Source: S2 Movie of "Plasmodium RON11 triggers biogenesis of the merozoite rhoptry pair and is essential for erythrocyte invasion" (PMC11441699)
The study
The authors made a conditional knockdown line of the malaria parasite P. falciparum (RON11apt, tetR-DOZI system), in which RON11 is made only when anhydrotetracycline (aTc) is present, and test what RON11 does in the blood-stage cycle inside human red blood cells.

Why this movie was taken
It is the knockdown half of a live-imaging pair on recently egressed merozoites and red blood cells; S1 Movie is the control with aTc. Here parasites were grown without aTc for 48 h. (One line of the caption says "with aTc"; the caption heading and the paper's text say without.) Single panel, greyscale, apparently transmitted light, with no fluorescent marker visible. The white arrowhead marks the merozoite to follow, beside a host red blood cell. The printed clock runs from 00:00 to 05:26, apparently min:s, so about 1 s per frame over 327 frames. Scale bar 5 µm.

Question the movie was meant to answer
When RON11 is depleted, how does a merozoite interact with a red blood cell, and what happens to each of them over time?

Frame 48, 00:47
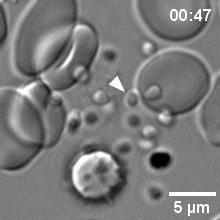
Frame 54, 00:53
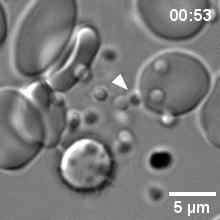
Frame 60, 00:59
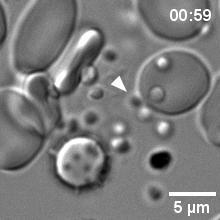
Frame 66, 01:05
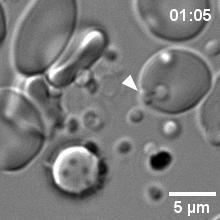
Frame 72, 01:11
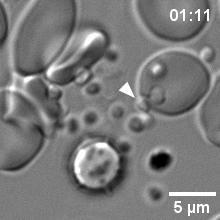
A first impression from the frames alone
An unmarked merozoite may be the one that entered, or nearly entered, the marked host at about 00:47. Frames: at 00:46 an unmarked merozoite lies across the host rim. At 00:47 it appears as a sharply outlined oval about 1 µm further in, and it then holds nearly the same place until the host turns angular at about 01:30. Other bodies on this host slide or leave. Established: echinocytosis normally follows soon after entry or apical secretion. Inference: the delay from overlap to spiking (about 43 s) would fit this parasite as the trigger, with the arrowed one as a bystander. If it did enter, 'no entry under knockdown' fails for this host. If it stalled on the surface, it is a better example of arrest than the arrowed parasite. No constriction is visible, and the inward step is faster than usual entry, so surface anchoring is still more likely.

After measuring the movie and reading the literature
Unmarked parasite parks on host, probably never enters
In one movie, a second, unmarked malaria parasite rolls about on the marked red blood cell and then sits in one spot for about 50 seconds until the cell turns spiky; it does not look like the parasite seen entering in the control movie, but a flat movie cannot prove it stayed outside.

What cannot be tested comes first: the movie is one focal plane without a membrane label, so inside versus outside cannot be proved. The case is one body on one host.

A merozoite that enters a red cell is normally followed by host spiking (echinocytosis). The first reader saw an unmarked merozoite apparently slip inside at 00:47. The parking is real. The body straddles the rim at frames 42-47, appears 1.19 µm further in at frame 48, then moves only 0.29 µm net by frame 97, as the outline turns angular. But the best-linked track has it within the outline already in frames 32-40, then at the rim, then in again, and 4 of its 15 earlier steps exceeded 1 µm. Links among crowded bodies are uncertain at 34-35 and 38-41. The jump looks like one more roll.

The single control entry gives a reference. That parasite fades to a blurred ring within about 10-15 s. Before spiking, none of its 23 frames reaches the knockdown body's lowest local contrast (maximum 9.7 against minimum 13.5), with similar noise and similar settled merozoites in both movies. After spiking the ranges overlap: 4 of 89 control frames reach 13.5. Published internalisation takes 10-11 s, and I see no pinch, though my edge measurement failed. Staying on the surface is the best reading, at about 80%.

Three measurements go against it. The body loses about a third of its contrast at frames 67-78 and recovers, while the neighbouring upper body stays steady. It is fainter than that neighbour throughout, and fainter than during its own rolling. And a pale spot of similar size remains at the rim to the end, of unknown identity, because the body was lost after frame 115. Transient embedding, about 11%, is therefore open; rotation or overlap would look alike.

What triggered spiking is untested. At least three merozoites, the marked one, this one and the upper one, were on or touching the host by then. Fig 3A prints the unmarked bodies without arrowheads, and the passages I found do not say how spiking was assigned.

The biology is known. The source reports attachment without entry (0 of 53) and echinocytosis (33 of 44); blocking AMA1-RON2 gives the same outcome; ejection after apparent entry is known from myosin mutants but not shown here. What is left is a caution about attribution in this one movie. Nothing here overturns 'no entry' for this host, and nothing proves it. Fast z-stacks with a membrane dye would decide.

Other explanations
1. Later partial embedding or failed entry at about 01:06-01:22, then release: about 11%. For: dimming and recovery seen in this body only; a dark link to the rim at frame 66 and 86-97; lower contrast than its neighbour. Against: bobbing, rotation or overlap with the marked merozoite would do the same; published ejections follow completed echinocytosis, whereas this recovery precedes spiking.
2. Entry at 00:47: about 5%. For: delay to spiking fits the published 31-38 s averages and 20-60 s range. Against: one-frame step, earlier overlap, no pinch seen, no ring-like fading.
3. Lying close without real attachment, or beneath the cell against the coverslip: about 4%. For: not tested directly. Against: 0.29 µm net shift in 48 s after a rolling phase.
4. Splice or display artefact: under 1%.
Trigger of spiking, a separate question: the marked merozoite, this one, the upper body or several together; no measurement here separates them.

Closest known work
Nearest: PMC11441699 (source; opened in passages and figures). Same: attached, non-entering RON11-depleted merozoites followed by host echinocytosis. Different: it follows the marked merozoite only.
PMC4344246 (Weiss 2015; opened in passages). Same class: with RON2 or R1 peptide, merozoites deform the host and do not invade, yet echinocytosis occurs; with RON2 peptide they appear to embed in the surface. Different: peptide block, not RON11 loss.
PMC7644091 (opened in passages). Type B, ejected after apparent internalisation; Type C, deformation without internalisation; Type D, attachment only. This body would fit C or D; B is not shown. Different: myosin mutants.
Search results only, not opened: PMC7075938, PMC8828742, PMC10269477 (other invasion knockdowns), PMC8206130 (lattice light-sheet imaging of invasion).
Left as new: only that, in this one representative movie, at least one unmarked merozoite was parked on the marked host when it spiked, so assigning the spiking to the arrowed one is not secured by the movie.

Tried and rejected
Rim pinch by radial profile: unusable, neighbouring bodies supply the brightest edge, so 'no pinch' rests on eye inspection only. Where spiking begins, by outline deviation: left sectors are contaminated by attached bodies from the start. Following the body past frame 115: lost. Late spot as the same body: size and place compatible, continuity not shown; could be a dimple, spicule or another merozoite. Contrast divided by raw host noise: this came out against a difference (S2 body 2.8, S1 entered parasite 2.6). Repeating it showed that the S2 noise value was inflated by the shading slope across the host; with the slope removed the noise is alike in both movies (3.2-4.3 and 3.3-3.4), so the raw-contrast comparison is the fairer one. Comparing with other bodies on the host as surface controls: they are brighter than this one, so it is not a simple match to them.

